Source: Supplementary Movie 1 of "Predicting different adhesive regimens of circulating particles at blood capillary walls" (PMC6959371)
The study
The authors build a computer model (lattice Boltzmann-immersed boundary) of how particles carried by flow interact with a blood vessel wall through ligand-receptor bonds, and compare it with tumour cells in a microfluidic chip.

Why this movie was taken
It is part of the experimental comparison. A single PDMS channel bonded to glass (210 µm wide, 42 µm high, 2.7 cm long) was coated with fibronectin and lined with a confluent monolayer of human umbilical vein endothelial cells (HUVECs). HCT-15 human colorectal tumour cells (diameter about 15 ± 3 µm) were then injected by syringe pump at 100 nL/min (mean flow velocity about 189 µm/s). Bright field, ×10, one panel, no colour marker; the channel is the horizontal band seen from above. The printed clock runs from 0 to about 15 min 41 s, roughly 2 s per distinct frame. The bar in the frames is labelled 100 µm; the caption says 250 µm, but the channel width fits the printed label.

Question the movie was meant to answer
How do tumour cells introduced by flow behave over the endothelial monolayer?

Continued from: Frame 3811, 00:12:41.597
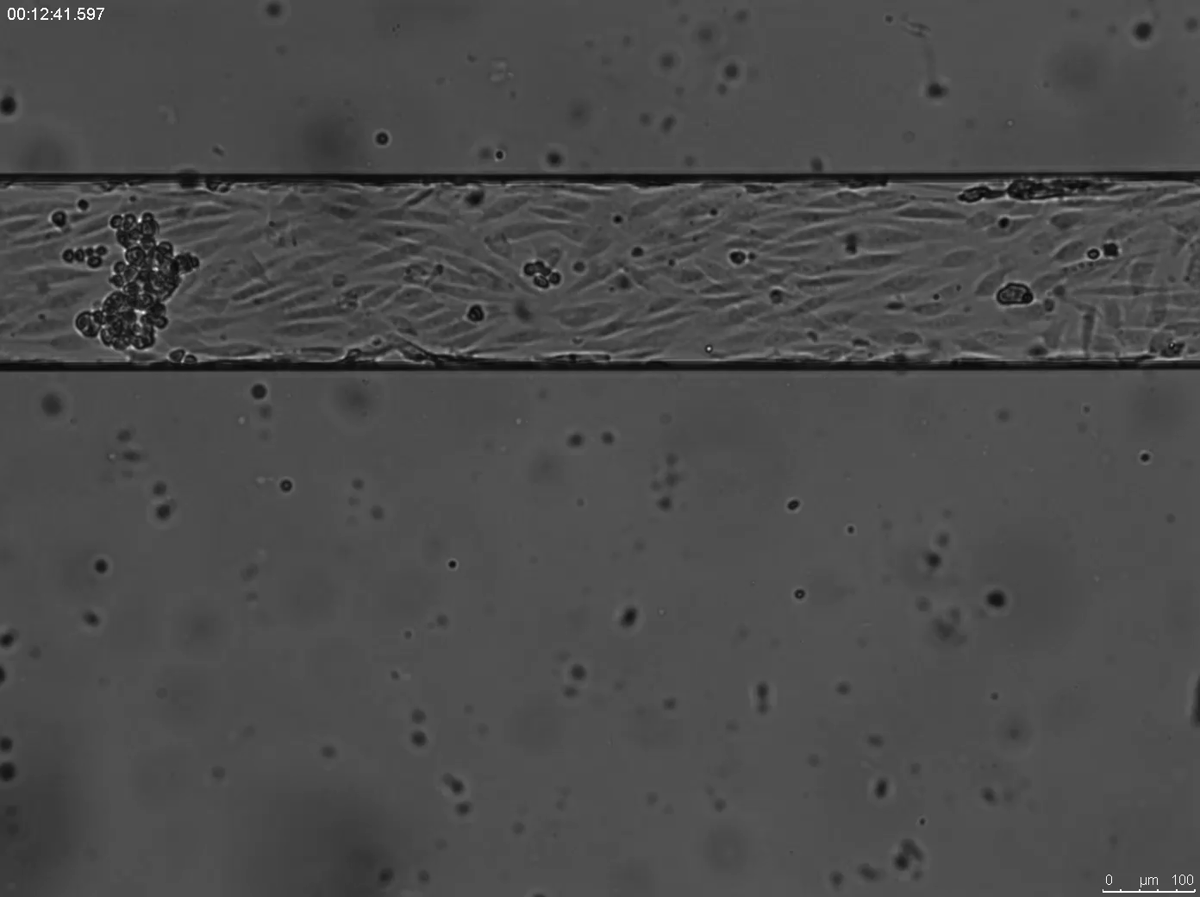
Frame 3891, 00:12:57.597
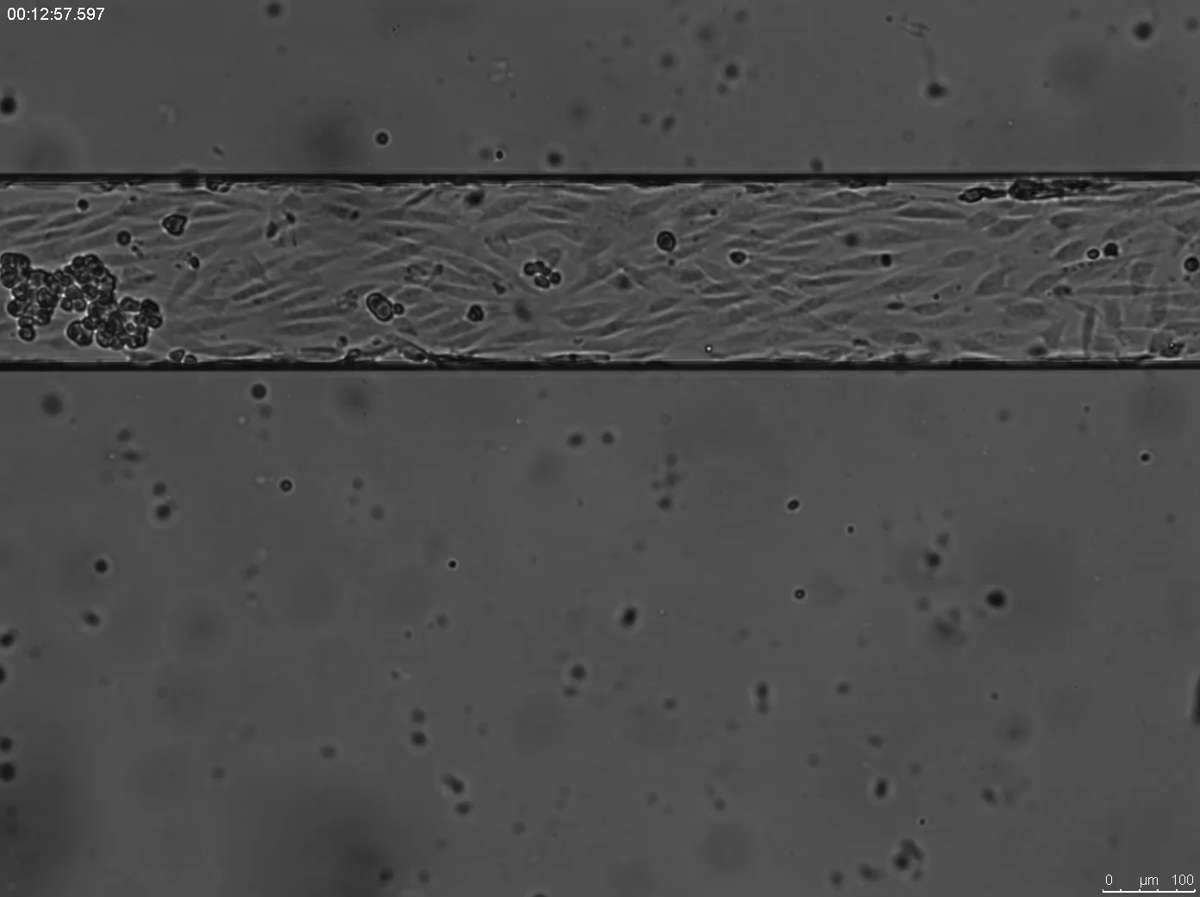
The original clump now holds the large tumour-cell aggregate from its downstream side, which weakens the simple-wedging explanation I gave earlier. The aggregate's free end swung roughly 140 µm downstream, at about 13 µm/s until 12:50, then slowed and barely moved after 12:56, while the clump's wall-side base shifted by about 10 µm or less. An obstacle cannot hold a mass that has passed it, so cell-cell adhesion, probably E-cadherin, may be bearing tension; new bonds between the aggregate and endothelium could share the load. Turning along the flow reduced the blocked width from about three quarters to half, which should ease drag on the anchor.

A single cell has stayed beside the clump since about 12:48, perhaps shed or merely uncovered. The downstream chain can no longer be distinguished from the aggregate. Upstream, a compact group nearly stopped for about 5 s, then swept past the midway group without being caught, consistent with short-lived bonds or snagging. The HUVECs show no visible retraction.

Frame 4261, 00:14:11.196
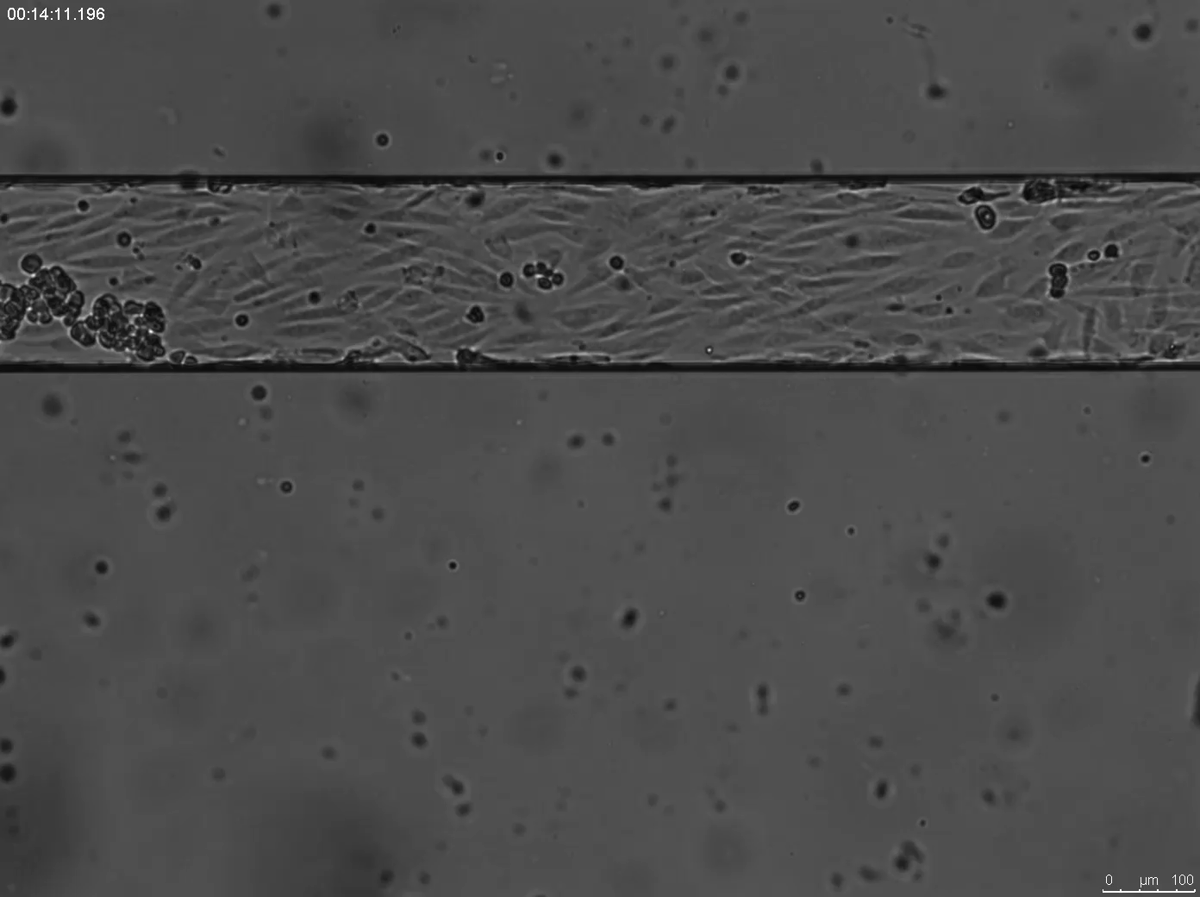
The endothelium is still holding the combined tumour-cell mass, but the joint between its two parts is giving slowly. The original clump barely moved over 74 s. The aggregate downstream slipped roughly 30 µm and settled toward the side wall, leaving a narrower neck. The hold now reported has lasted well over a minute, so firm cell-cell adhesion is likelier; the aggregate may also have gained its own wall bonds.

Capture of newcomers remains inefficient. A small group touching the clump's upstream edge at 13:34 was no longer distinct by 13:47, and another beside the aggregate at 13:59 had left by 14:11; one round cell now sits on its mid-channel side. The midway group and far-upstream pair held. Of two small groups entering upstream, one crept steadily at about 12 µm/s while the other nearly stalled for some 6 s and then moved at 15-40 µm/s, so wall braking differs from moment to moment.

The endothelium is opening locally at its edges. The two HUVECs parting at one side wall have rounded and the thread between them has just given way. On the opposite wall the end of another HUVEC drew back about 25 µm against the flow after 13:00, leaving clear space beside its neighbour. Movement against the flow points to endothelial contraction rather than lodged tumour cells. The sheet on the floor looks unchanged.

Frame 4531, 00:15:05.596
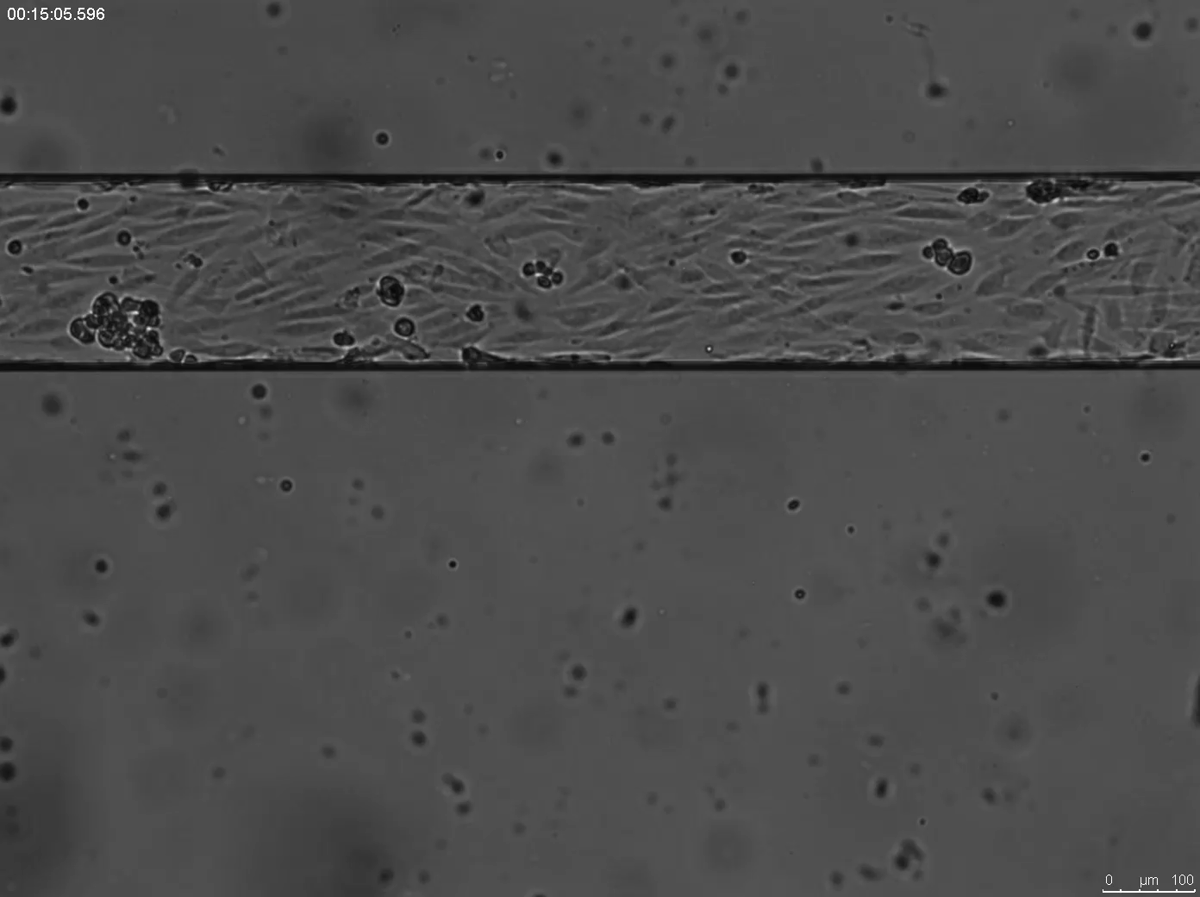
The endothelium keeps its original tumour-cell clump but loses the large aggregate, because the joint between them failed before the clump's anchorage did. The narrow neck still bridged them at 14:20 and opened at about 14:25, after nearly two minutes of contact. The freed aggregate was not swept off: its trailing edge crept about 45 µm in half a minute (1-2 µm/s), almost stopped from 14:47 to 14:57, then left the field by 15:05. Its own endothelial contacts, whether bonds or friction, were therefore resisting drag, so I probably gave cell-cell adhesion too much credit for the earlier hold. The clump barely moved.

Newcomers move in fits and starts: a trio, if the same throughout, advanced at about 28, 7 and then 30-37 µm/s, as expected of transient contacts. A small group passed the midway cells uncaptured. Those cells and the far-upstream pair held.

The broken thread between the two parted HUVECs at the side wall recoiled by about 20 µm into one of them, as a retraction fibre under tension would, and both stayed compact. On the opposite wall the withdrawn HUVEC end crept back a further few micrometres. Elsewhere the layer looks unchanged.

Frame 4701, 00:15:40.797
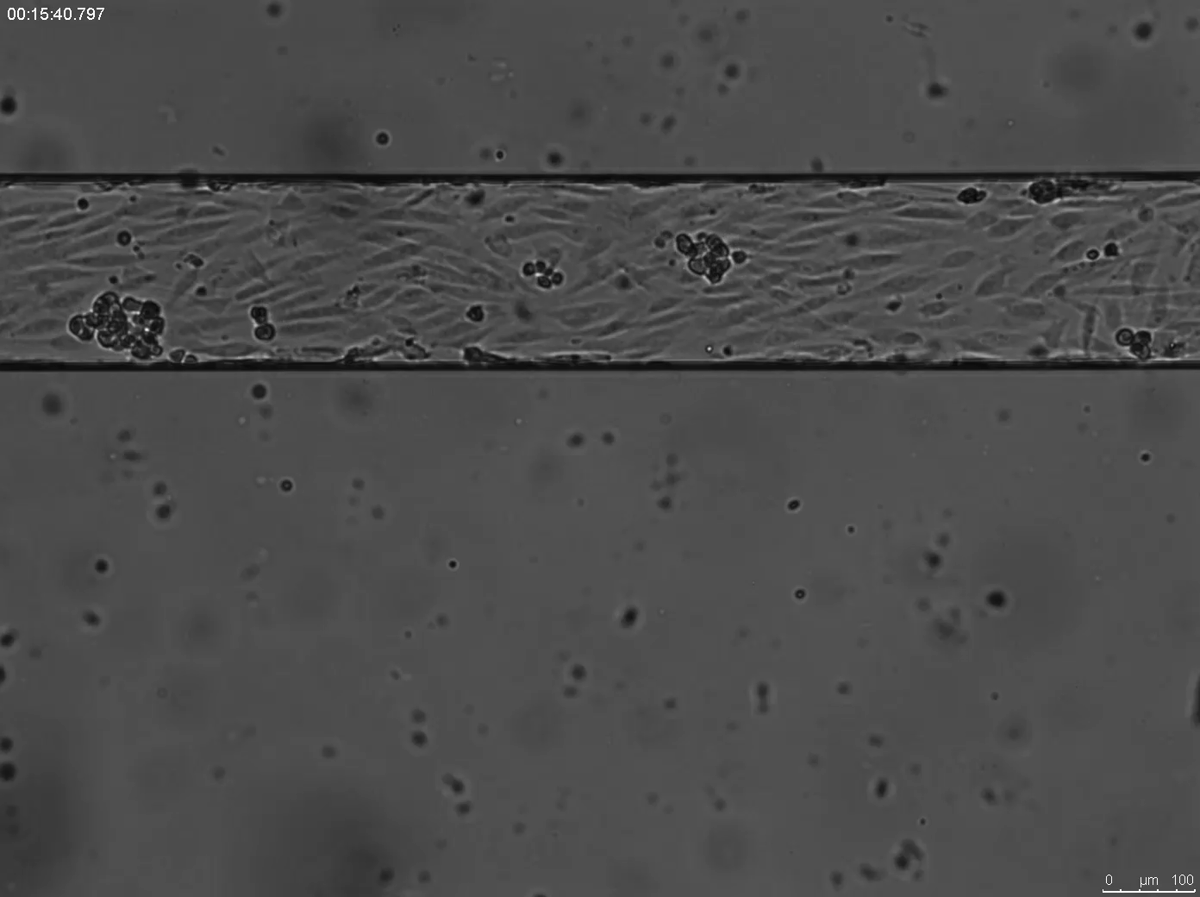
The endothelium ends the movie holding a few tumour-cell footholds while most cells keep passing. The original clump, midway group, far-upstream pair and several single cells stayed put for these 35 s.

Two single cells, if tracked correctly, each crossed the endothelium at about 25 µm/s, then slowed to 8 µm/s at the same place, roughly 100 µm upstream of the clump. Shared braking there suggests flow slowed by the clump, or a stickier endothelial patch, more than chance bonding. By 15:28 neither was distinct; the clump's edge changed little, so capture is uncertain.

A new aggregate of about ten cells averaged 60 µm/s from 15:34, in bursts, and now abuts a fixed single cell; whether it is held is unclear. A small group apparently slowed beside another fixed cell, then left.

The HUVECs that parted at the side walls stay apart, but the sheet on the floor shows no gap and no tumour cell clearly spreads or crosses. The movie therefore shows reversible capture; in another flow chip, no crossing was seen even by 6 h (PMC6027408).

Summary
Flow delivers HCT-15 cells over a HUVEC layer, where wall contacts, probably short-lived ligand-receptor bonds plus friction, compete with drag. Some cells passed near the nominal flow speed from the start, some slowed to 3-8 µm/s, and by 1:58 a few had stopped near a side wall. That foothold reached seven or eight cells by 3:57, about a dozen by 5:54 and nearly twenty by 9:26, because held cells, together with the endothelium, caught or blocked newcomers. At 6:30 its mid-channel arm folded while its base held. A midway group grew from one arrested cell, roughly doubled by 7:08, then shed part of itself at about 10:42. Flow reversed for about 5 s near 3:48, 4:51, 7:20 and 8:08: loose cells were carried upstream while held ones stayed. An aggregate of at least 30 cells entered at about 12:00, alternated between creeping and near-free travel, struck the clump by 12:38 and hung downstream until their joint opened at about 14:25. At 15:41 the clump, a compact midway group and several single cells remained, while the downstream group was no longer recognisable. The HUVEC sheet stayed largely unchanged, but cells along both side walls contracted and parted from their neighbours.

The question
The movie answers this partly. Tumour cells show a range of behaviour: free transit, intermittent creeping or tumbling, brief arrest, and lasting hold by a minority, often in groups. Frames at 6:32 and 10:18 show held and moving cells together; 12:42 shows the large aggregate meeting the clump, and 15:41 shows the clump still held after that aggregate left. The reversals separate anchored cells from those merely drifting slowly. No tumour cell clearly spread or crossed the endothelium in under 16 minutes. Bright field cannot identify the bonds or separate them from friction and snagging, and there is no blocked-receptor or bare-channel control. Flow was not perfectly steady, and tracks across 2 s gaps are uncertain for fast cells.

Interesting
First, held tumour cells seem to seed further capture, yet the large aggregate's joint failed before the clump's anchorage, and a trio tore off the clump's tail at about 11:57. Cell-cell adhesion may therefore widen capture while limiting clump size. I am fairly confident of the growth, less of the mechanism. E-cadherin blocking, or injecting single-cell suspensions, would test it.

Second, several of the most persistent bodies, including the far-upstream pair and the dark midway one, were already present at 0:00. If they are tumour cells, longer contact may strengthen adhesion; they could instead be debris or rounded HUVECs. Against a simple rule, one cell held for over five minutes vanished when the large aggregate passed at 12:07. Confidence is low. Pre-labelled HCT-15 cells, with detachment measured against contact time, would decide.

Third, spindle-shaped HUVECs at both side walls shortened from about 9:45, with ends drawing back roughly 40 µm against the flow; a thread between two of them broke by 14:11. This suggests local endothelial contraction, perhaps from injury, poor attachment or tumour-derived signals. Confidence is high for the retraction and low for its cause. Labelled VE-cadherin and actin, with a flow-only control, would test it.

